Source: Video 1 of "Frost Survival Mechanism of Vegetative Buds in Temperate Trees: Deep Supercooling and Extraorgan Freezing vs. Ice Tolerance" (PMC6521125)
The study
The authors collected midwinter twigs of 37 temperate woody species near Innsbruck, Austria, and used infrared imaging, thermocouples and cryo-microscopy to study freezing in and around vegetative buds.

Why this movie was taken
It records one species, Pinus cembra, during the high-temperature exotherm (HTE), the heat released at the first freezing event on cooling. A twig piece of about 3 cm with a terminal bud was cut lengthwise, laid cut face up and cooled at 4 K/h. Ice-nucleating bacteria were applied on a wet yarn to an incision in the stem opposite the bud. This is infrared differential thermal analysis: an image from just before freezing is subtracted, so grey level shows temperature change, brighter meaning warmer (heat released by freezing). There is a single panel, with no stain or marker. The camera recorded 15 images per second; playback speed is not stated, and no clock or scale bar is visible in the frames supplied.

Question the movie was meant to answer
Which parts of the sectioned shoot and bud release heat during this freezing event, and in what order?

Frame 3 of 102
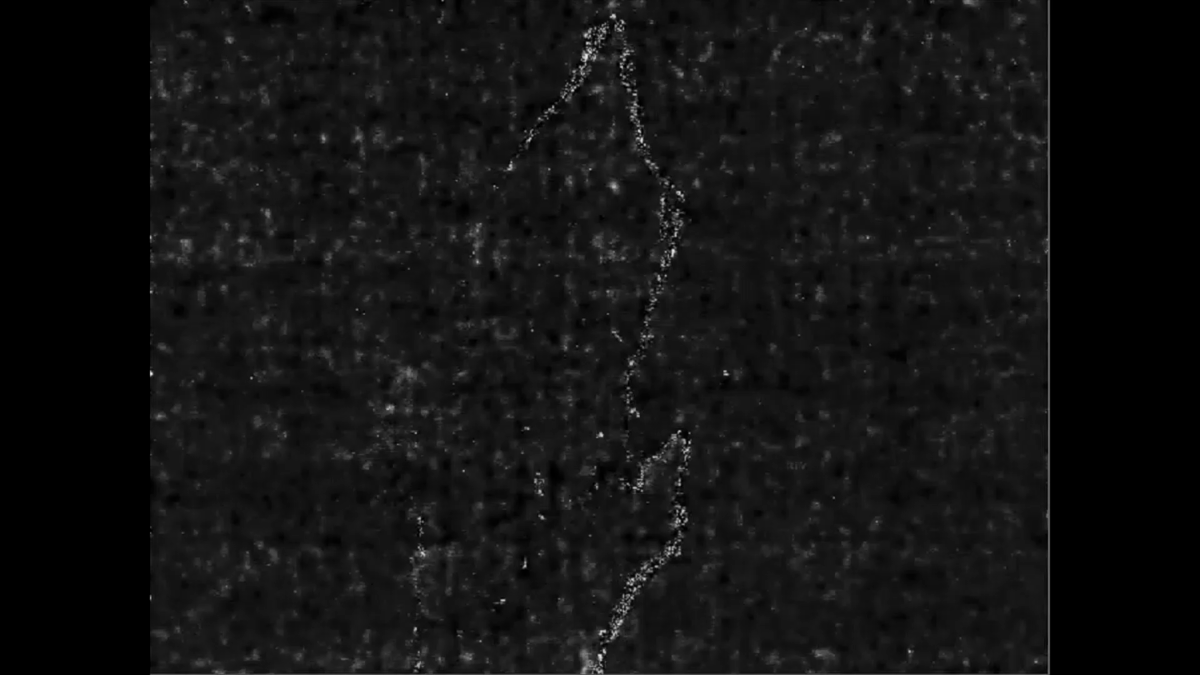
The sectioned shoot still seems to be liquid and supercooled: no stem or bud tissue stands out as a continuous warm area, so no freezing has clearly begun. Only a sparse, speckled outline is visible, tapering to the bud tip at the top and running down to the stem at the base, with a small pointed projection on one flank that may be a scale or side structure. Those edges are probably subtraction noise where shoot meets background, rather than heat.

A terminal pine bud holds an embryonic shoot, with its apical meristem and primordia, wrapped in overlapping scales and joined below to the stem's pith, xylem and bark. Water in xylem conduits and cell walls can stay liquid below its melting point until something nucleates ice. Here bacteria on the stem should start it, opposite the bud. In other woody plants, ice then runs quickly through the xylem and apoplast, and its latent heat produces the HTE, while living cells stay unfrozen inside and lose water to the extracellular ice.

The test is whether ice crosses from stem into bud. An embryonic shoot that stays cool would suggest a barrier and supercooling; one that warms itself would suggest ice within it, though conducted heat can blur that distinction.

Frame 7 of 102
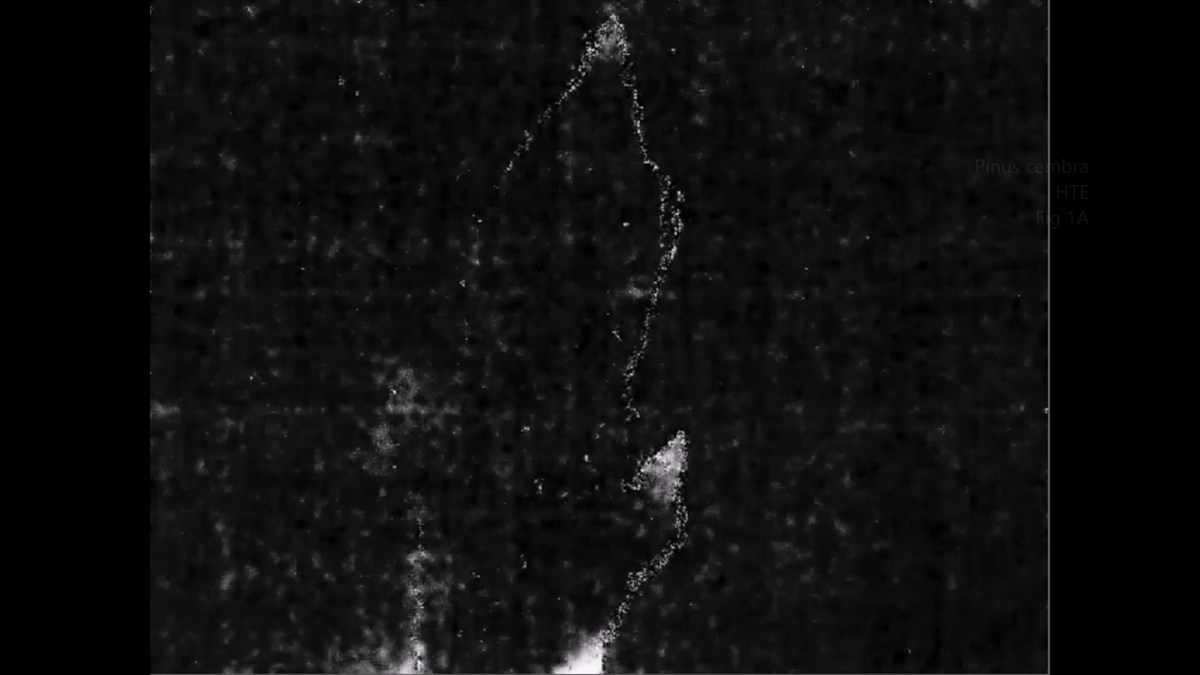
Freezing has probably now begun in the stem, and its latent heat enters the view from the base, the side where the bacteria were applied. Two warm areas appear there, one on each side of a cooler middle, and by the end they are broader, with a fainter streak reaching up one flank. In a lengthwise-cut shoot, that pairing fits ice advancing through the xylem or bark on either side of the pith, though these images cannot say which tissue.

The small side projection, which I had put down to edge noise, fills in as a solid warm patch, so it is really warming. No warm path links it to the stem base. Ice may have reached it below the cut face, or this thin, exposed piece may simply follow small changes in air temperature. The bud tip also brightens, but unsteadily, so I would not call that freezing. The embryonic shoot region shows no coherent heat, so there is no evidence yet of ice inside the bud.

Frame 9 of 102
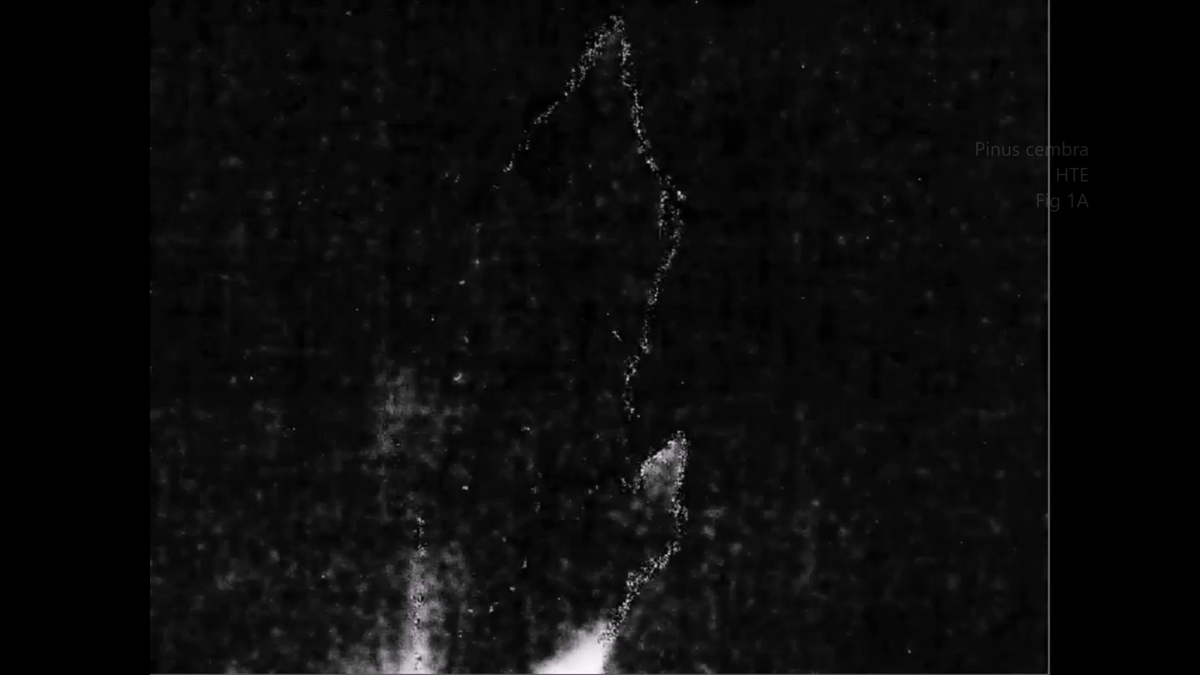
Heat release at the stem base is growing, which strengthens the case that ice is spreading in the stem. The warm area on the side with the projection widens inward, toward the shoot's axis, while the one on the opposite flank brightens and reaches a little further toward the bud. Both gain although the display is being rescaled to fit the stem's heat, which dims everything else, so general warming cannot explain them. The stem centre between them is still cooler, as expected if water freezes first in the xylem or bark around the pith. Some of the spread is probably conducted heat, especially the haze on both sides of the opposite flank's edge.

The side projection looks fainter, but not much more so than the background, so it has probably kept most of its warmth. A brief exotherm there, or a thin piece following the air, both remain possible. The bud tip dims more than the rescaling explains, so its slight warmth was probably not freezing. The embryonic shoot region shows no coherent warming, so there is still no sign of ice crossing into the bud.

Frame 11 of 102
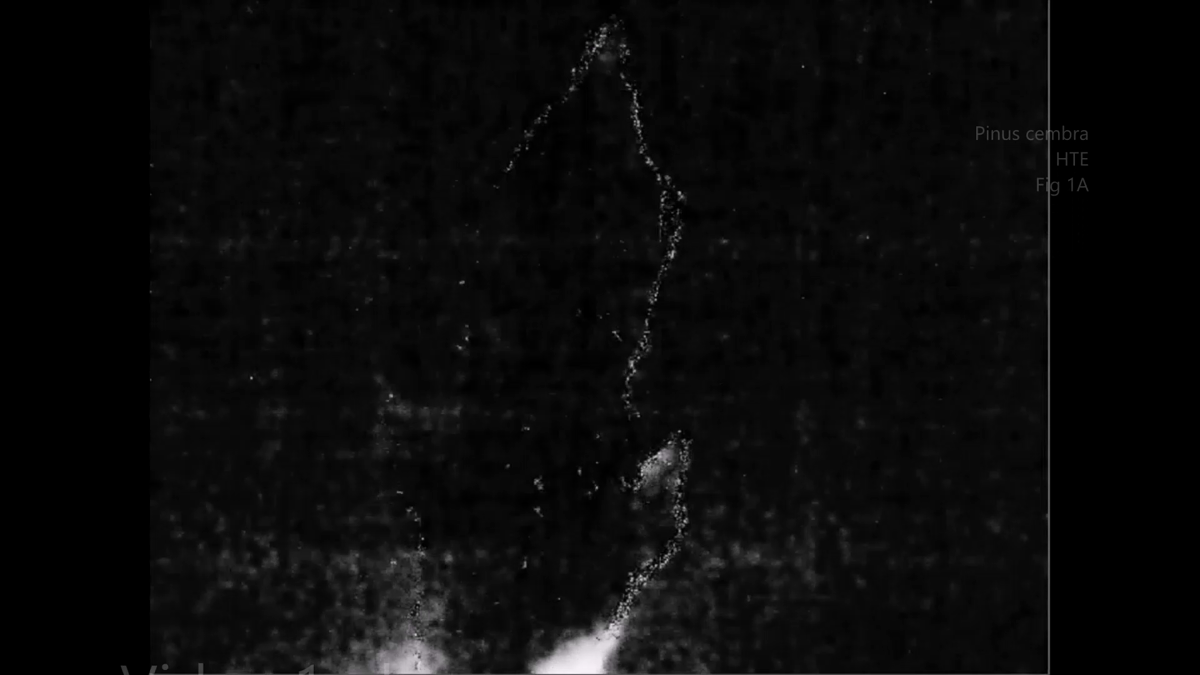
Heat release continues in the stem base, with most of the gain on the flank opposite the projection, where the warm area becomes brighter and wider at its lowest part. The area on the projection's side stays strongly warm and grows only slightly, while the stem centre between them remains cool. Sustained heat from the same two places fits ongoing freezing in the xylem or bark, with the pith probably lagging or holding little freezable water.

The fainter streaks higher on the opposite flank have largely faded, so I was wrong to read them as ice reaching further toward the bud: freshly frozen tissue should not usually lose its warmth so quickly. The low haze now extends beyond the shoot on both sides, so it cannot mark freezing tissue alone; warmed air or image noise may contribute.

The projection dims again, which does not support continuing freezing there. The embryonic shoot still shows no coherent warming.

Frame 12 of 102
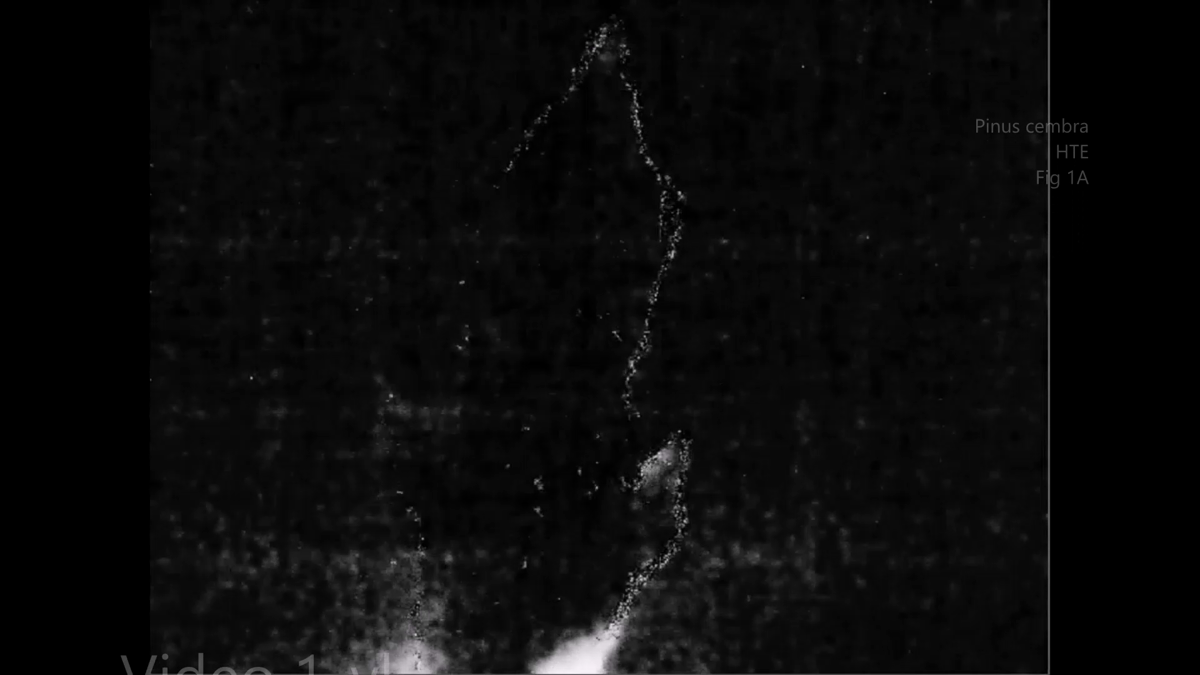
The stem and bud show no new thermal change: the two warm areas at the stem base keep the same extent, the stem centre between them stays cooler, and neither the side projection nor the embryonic shoot gains heat. Even the fine background speckle is unchanged while the caption moves, so this is probably the same thermal image held on screen. The stillness therefore cannot be taken as ice stopping in the stem, or as a barrier holding it back below the bud. The state of the shoot remains as before, with heat from probable freezing on both sides of the stem base and no evidence of ice in the embryonic shoot.

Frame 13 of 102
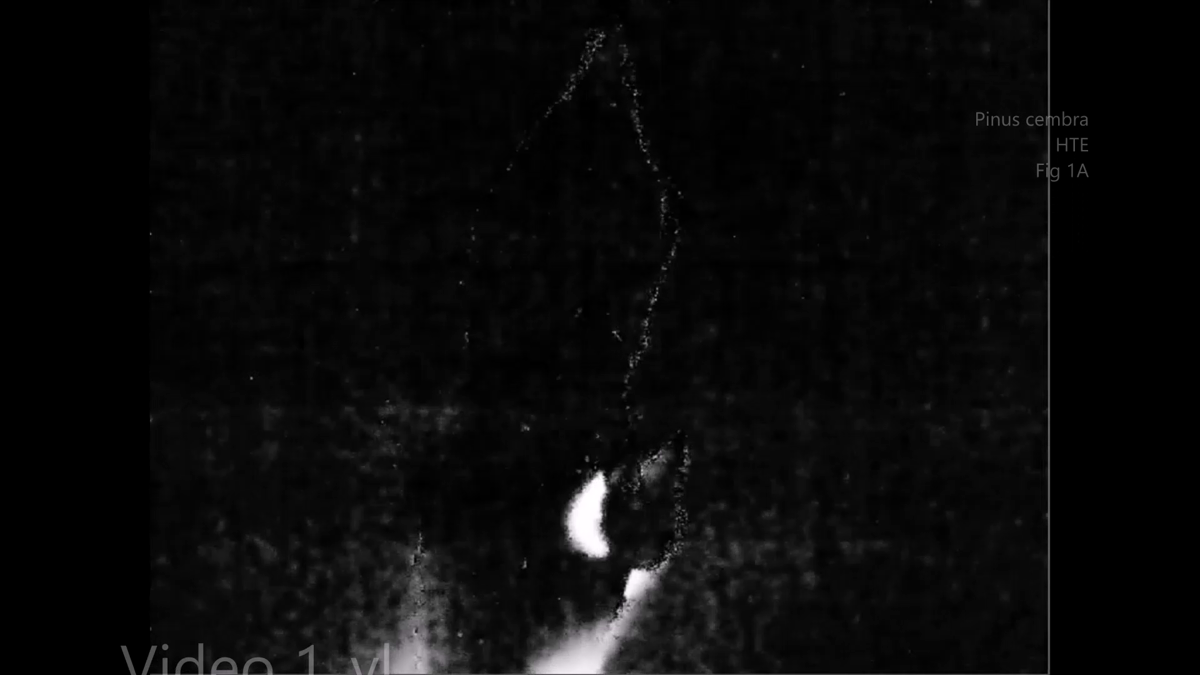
Ice has very probably reached a new part of the stem: a crescent of tissue near the axis, level with the side projection, goes from no visible heat to intense warmth within one interval. Its sharp edges suggest a confined tissue freezing fast, before much heat could be conducted away. A cool gap separates it from the warm base, so ice probably arrived through xylem or other tissue below the cut face; independent nucleation is possible but less likely. It may be a curved piece of stem xylem or tissue supplying a side structure, which this view cannot settle.

On the projection's side, the stem base also warms farther up its flank, ending in a sharp edge that fits an ice front better than diffuse heat. The opposite base keeps its heat: it stays about as bright although the display is rescaled for the hotter tissue and the background dims, so freezing there is probably sustained.

The projection fades by more than that rescaling explains, so it is probably cooling. The embryonic shoot above still shows no coherent heat, so freezing appears confined to tissue below it.

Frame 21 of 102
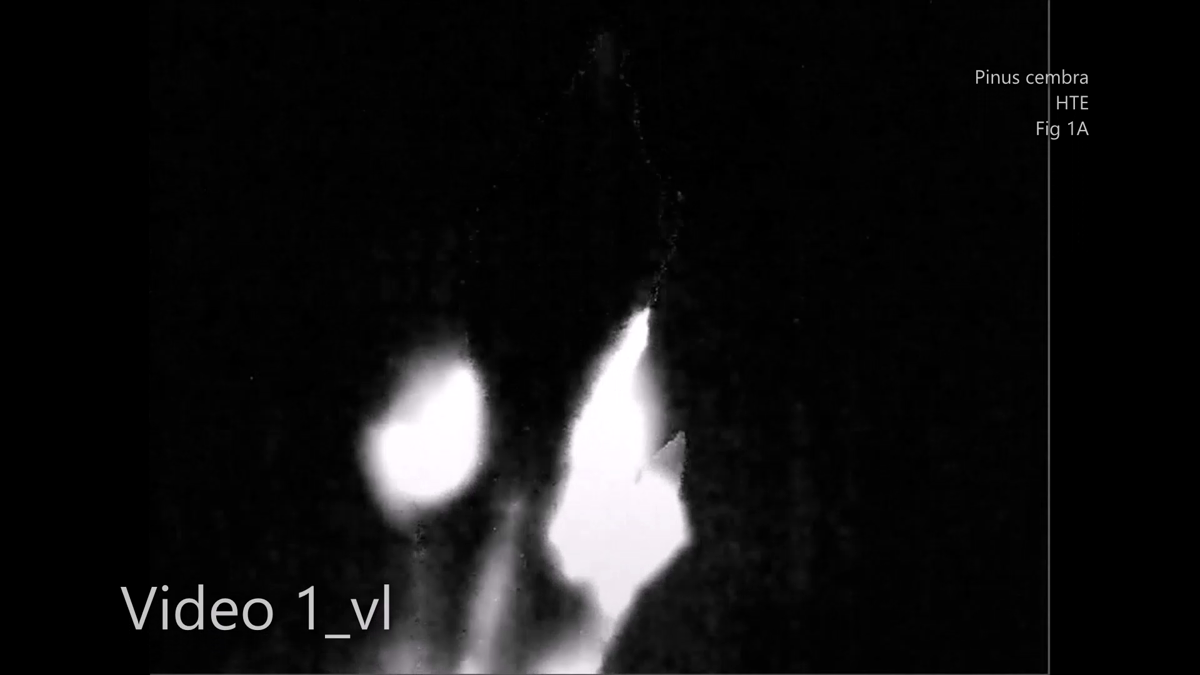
Ice has now very probably entered the outer tissues at the bud's base, one side before the other. The isolated crescent spreads outward and joins the warm flank on the projection's side. Warmth then climbs more slowly as a narrowing tongue along the lower bud margin, as expected if ice runs through the bases of overlapping scales; in Norway spruce, bark and scale bases around the bud also freeze, just after the first spread of ice in the shoot (PMC5725666). This supports my earlier idea of a hidden connection, but freezing is no longer confined to tissue below the bud.

The opposite flank freezes next: a small curved patch thickens into an oval with no visible warm link to the stem, so ice probably arrived below the cut face. Last, a fainter streak rises through the stem between the flanks, perhaps xylem beside the pith.

The bud axis between the two patches, and the embryonic shoot region above, stay cool behind fairly sharp inner edges. That fits a barrier and supercooling, though ice may simply not have arrived yet. The projection warms after the flank beside it, to about half the display range, probably by conduction.

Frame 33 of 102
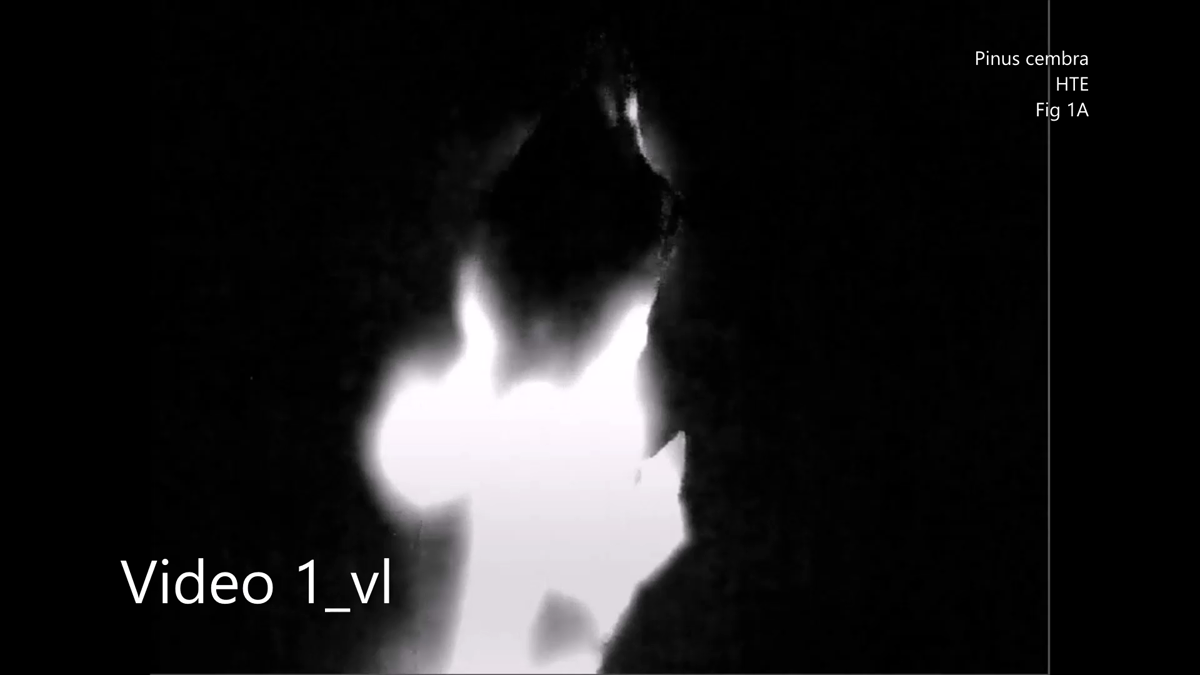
Ice has now very probably filled the stem axis up to the bud's base, where its fast advance ended below the embryonic shoot. The central strand rises quickly, brightens and merges with the flank on the projection's side. My earlier suggestion of a barrier between the two flanks was wrong: ice had simply not arrived there. On the opposite flank, a patch appears above the oval and joins it as a horn along the lower bud margin, probably ice entering scale bases.

Once formed, the warm dome at the top of the axis hardly advances: over the next three images it moves less than a tenth as far as it had just risen in one. Only haze spreads above it, as expected from conducted heat. Later, warmth appears along the upper bud margins, strongest near the tip on the projection's side, probably ice in outer scales reached by a hidden route.

The embryonic shoot region stays cool between them, so it did not freeze together with the stem. A barrier with supercooling behind it would do this, as in Norway spruce, where crown tissue under the shoot stops ice (PMC5725666). Pines are a doubtful match: they are reported to lack that tissue, and earlier work lists Pinus cembra buds as tolerating extracellular ice (PMC4249714). Ice that enters late and slowly therefore remains possible.

The projection warms gradually, so conduction remains likely there.

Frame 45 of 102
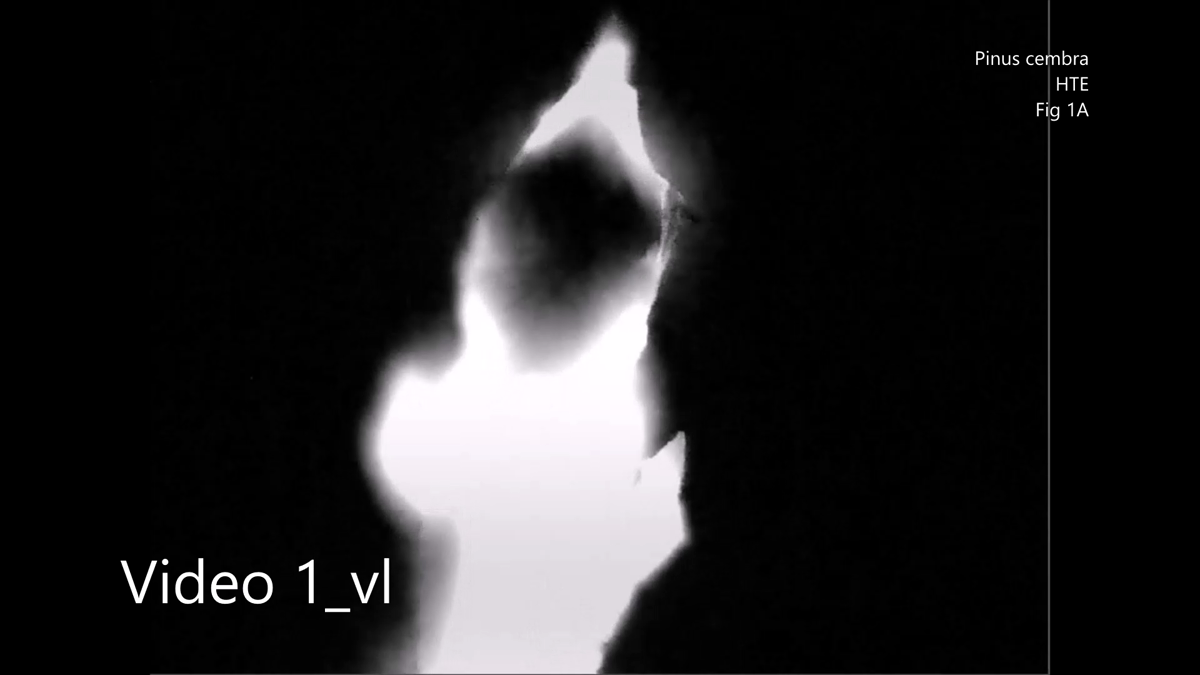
The scales around the bud tip have now very probably frozen, while the embryonic shoot they enclose still shows no exotherm of its own. Heat strengthens first in the upper scales on the projection's side, then appears as small, sharp streaks in those on the opposite side. Both brighten quickly and fuse into a cap at the tip. The cap forms while the bud margins below it are still mostly cool, so ice probably came through scales hidden beneath the cut face; separate nucleation at the tip is possible.

The embryonic shoot region then warms slowly from its edges inward, mainly from below and from the flank opposite the projection. This smooth gradient around a shrinking cool core fits conduction from surrounding ice into tissue that is still liquid. Slow ice growth in inner scales, or at the rim of the embryonic shoot itself, could add to it, especially along the flank opposite the projection.

At the stem base, the cool patch within the stem shrinks gradually and disappears, either by conduction or by late freezing, while a cooler strip remains along the flank opposite the projection.

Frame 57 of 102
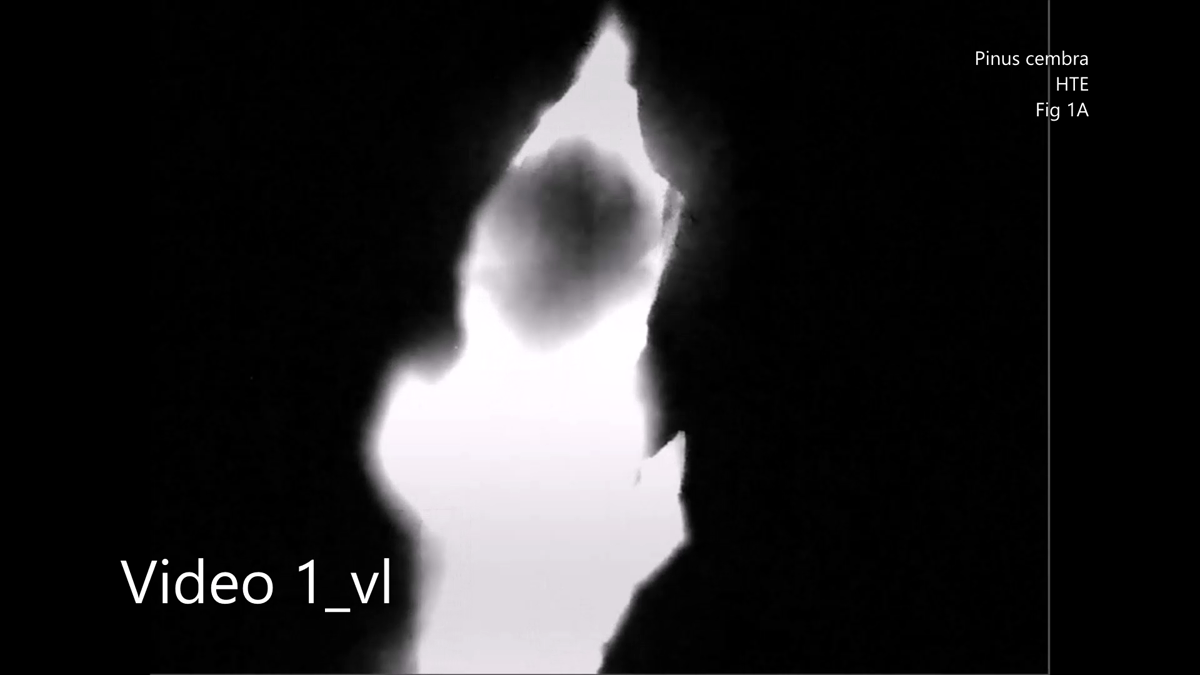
The embryonic shoot is being warmed by the ice around it and shows no sign yet of a freezing event of its own. Its region brightens gradually, first below and on the flank opposite the projection, while the coolest core persists high up toward the projection's side and fades from black to dark grey. No sharp front or sudden flash crosses it, unlike the stem and scales when they froze, so conduction into a liquid, probably supercooled core explains the change best. Slow freezing in its extracellular spaces is hard to exclude, and matters in a species whose buds are thought to tolerate such ice.

The warm cap extends slightly inward and the lower part of the bud margin opposite the projection fills in, so frozen scales now probably enclose most of the shoot. A thin strip on the other margin stays dimmer than its surroundings, perhaps dry scale with little water to freeze. In Norway spruce, such shoots lose water to ice outside them as cooling continues (PMC5725666), but these images cannot show that.

The cooler strip along the stem opposite the projection narrows to a thin edge.

